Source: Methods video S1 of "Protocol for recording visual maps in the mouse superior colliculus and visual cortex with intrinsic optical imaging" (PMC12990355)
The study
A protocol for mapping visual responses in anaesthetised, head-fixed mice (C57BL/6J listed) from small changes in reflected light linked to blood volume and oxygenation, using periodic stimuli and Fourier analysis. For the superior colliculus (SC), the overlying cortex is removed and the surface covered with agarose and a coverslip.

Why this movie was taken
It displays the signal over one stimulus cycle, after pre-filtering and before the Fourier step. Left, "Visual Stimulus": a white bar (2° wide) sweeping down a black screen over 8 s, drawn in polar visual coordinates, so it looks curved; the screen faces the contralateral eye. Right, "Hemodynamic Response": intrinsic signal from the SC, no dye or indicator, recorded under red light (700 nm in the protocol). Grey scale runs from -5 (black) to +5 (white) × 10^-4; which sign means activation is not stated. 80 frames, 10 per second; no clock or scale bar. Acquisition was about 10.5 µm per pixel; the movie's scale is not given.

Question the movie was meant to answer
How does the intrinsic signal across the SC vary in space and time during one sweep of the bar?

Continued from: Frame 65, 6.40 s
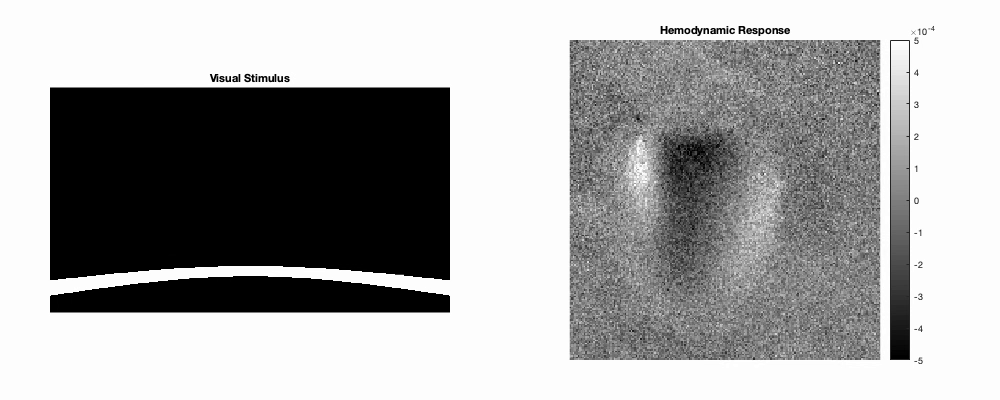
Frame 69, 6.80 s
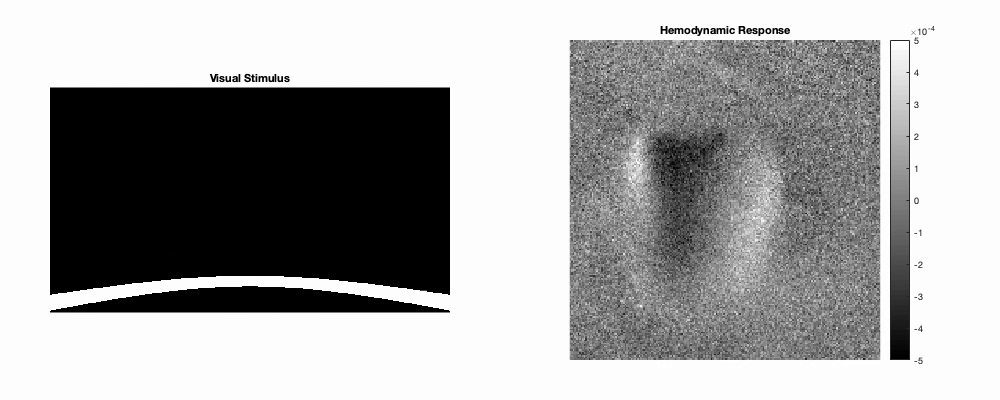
The wave is now reaching the rows driven late in the sweep. Over 0.4 s the negative strip takes the inner margin of the old positive remnant, most clearly near the vessel-like streak, while the remnant narrows and dims. This begins to meet the 6.40 s prediction: these rows are probably deoxygenating as the lower-field stimulus reaches them after a vascular delay. The bar's ends are only now reaching the screen's bottom edge, so the last responses should spill into the next cycle, as the pattern at 0 s suggested.

Behind the wave, the early-driven rows keep turning positive. Their band strengthens, widens into the strip's trailing margin and lengthens at both ends, including toward the streak where it had been weak. It now covers much more tissue than the remnant and rivals its brightness, nearly a second later than exact half-cycle inversion predicts. That supports a slower recovery than dip, though filtering still prevents reading positive as oxygenation above rest.

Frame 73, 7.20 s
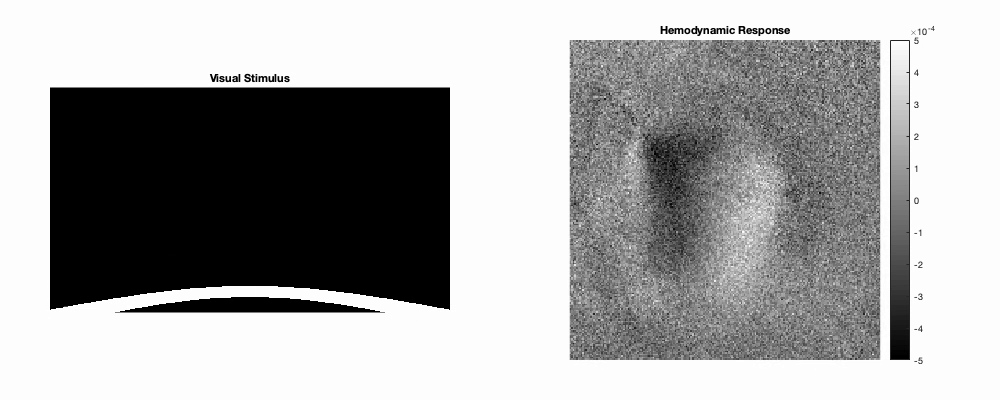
The collicular map is returning to the arrangement it had at 0 s: a negative band in the late-driven rows and a broad positive territory behind it. This strongly supports the idea that one sweep's blood response carries into the next, though a cycle-averaged or filtered signal would close the loop in any case.

Over 0.4 s the old positive remnant dims to a thin, weak streak as the negative strip shifts into its inner margin, so the late-driven rows are probably losing oxygen. Their outermost tissue has not yet turned negative, so the 6.40 s prediction is only partly met. Behind, the positive band clearly outshines the remnant and widens into the strip's trailing side. The strip's wedge loses its trailing arm near the vessel-like streak, so tissue there is recovering too, later than the rows' middle stretch.

The bar's ends are leaving the screen while its centre remains, so the lowest elevations are now shown only to middle azimuths. Vascular lag hides any effect of that so far.

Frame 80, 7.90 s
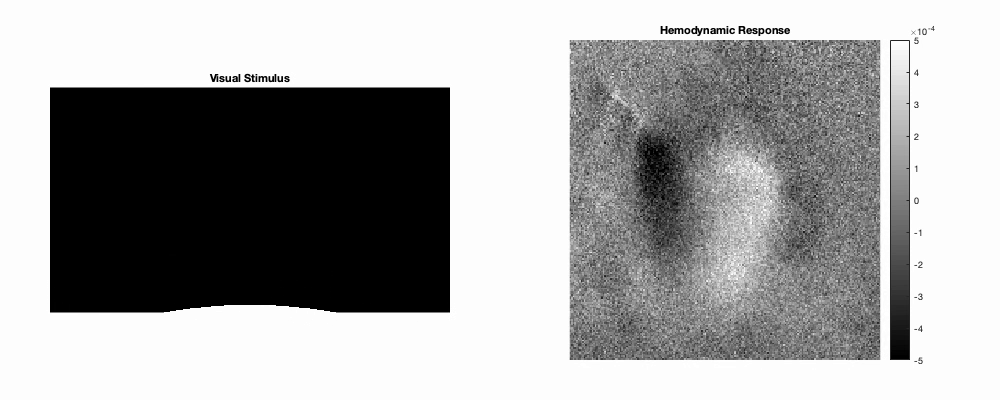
The late-driven rows now hold the negative phase, completing the handover that carries one sweep's response into the next. Over 0.7 s the negative strip shifts outward, narrows and darkens near the vessel-like streak, while the old positive remnant disappears. Part of the remnant's tissue turns negative and its outer margin falls to near zero, so the 6.40 s prediction is largely met. These rows were probably driven by lower elevations, as the last of the bar leaves the screen. Behind them, positive tissue broadens and brightens, consistent with reoxygenation but still relative to the filtered baseline: each site averages almost exactly zero over the cycle. The streak is positive again, so it too has completed a cycle.

A faint negative patch lies beyond the early-driven edge, before the next bar enters. It is separate from the tissue that formed the rim at 0.70 s: a neutral gap divides them, the patch was positive in mid-cycle, and the edge itself is still positive and level. The rim's fall at the start of the movie is thus locked to the bar's return, which supports the 1.00 s reading, although its near-immediate start is fast for blood and filtering or a timing offset may shape it. The patch is better read as a weak surround in opposite phase.

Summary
Retinal axons map the visual field across the superior colliculus, so a descending bar should drive successive rows of neurons. Their activity alters local blood volume and oxygenation, which changes red-light reflectance after a delay. At 0 s the late-driven rows were already negative and the tissue behind them positive, probably carried over from the preceding sweep. As the bar entered, the opposite, early-driven edge fell: its middle crossed zero at about 0.3 s and its two ends about 1 s later. The new negative strip matched the older band by 1.90 s, and by 3.20 s lay beside a positive band of similar total strength. Both moved steadily across the map in the same direction. The outermost early-driven rows began to recover by about 2.5 s, recrossed zero near 4 s and formed a visible positive band by 5.4 s. The negative phase reached the late-driven rows by 7.90 s, nearly restoring the opening pattern. Successive deoxygenation and oxygen-rich inflow could explain this order, but the activation sign is unstated. Each site averages almost exactly zero over the cycle, so zero is the cycle mean rather than rest, and either phase may partly reflect filtering.

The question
The signal varies as a travelling wave. Elongated bands of opposite sign move across a confined part of the colliculus in one direction, so each site is negative for about half of the 8 s cycle and positive for the rest, and neighbouring rows do so in sequence. The frames at 1.90, 3.20 and 6.00 s show the progression; 7.90 s closely matches 0 s, closing the cycle. About 95% of the modulation is at the sweep frequency. The negative trough comes roughly 1.5-2 s after the bar enters at the early edge, and a little over 1 s to 2 s after it leaves at the late edge. A lag that similar suits negative as the delayed response, as does the red-light darkening reported in mouse visual cortex (PMC8826313), but it assumes that these edges represent the top and bottom of the screen. Amplitude also varies along the bands, mostly stronger near the vessel-like streak. The movie answers the descriptive question clearly. It only partly links the pattern to visual position: one sweep direction cannot separate retinotopic phase from vascular delay, and neither anatomical axes nor neural activity are shown.

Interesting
First, most of the responding tissue fell faster than it recovered: about 3 s from peak to trough against 5 s back, and nearer 2 s against 6 s at the early-driven edge. The positive peak there was late, near 8 s, but about as large as the dip. Blood may deoxygenate faster than it is restored. The asymmetry is clear; its cause is uncertain, since filtering could contribute. Isolated bar presentations with long blanks, imaged unfiltered at several wavelengths, would test this.

Second, the early edge was recruited from its middle toward both ends, about when the bar's ends came onto the screen. Screen coverage therefore probably shapes the outline of the driven tissue. Bands were also often weaker in the half farther from the streak, perhaps through visual drive, vessel density or exposure. The streak itself changed slowly from positive to negative and back at the sweep frequency, as a vessel coupled to the activity might. Vertical bars, a larger or shifted screen, a green-light vessel map and calcium imaging could separate these.

Third, faint tissue just beyond the early-driven edge swung in the opposite phase, negative at 7.90 and 0 s and positive near 3.5 s. The mean over the whole image stays near zero in every frame, so subtraction of that mean may create a weak opposite surround, but this patch is several times stronger than the average surround. Blood redistribution or surround suppression could add to it. Confidence in any biological cause is low. Repeated animals, blank trials and neural recordings there would help.

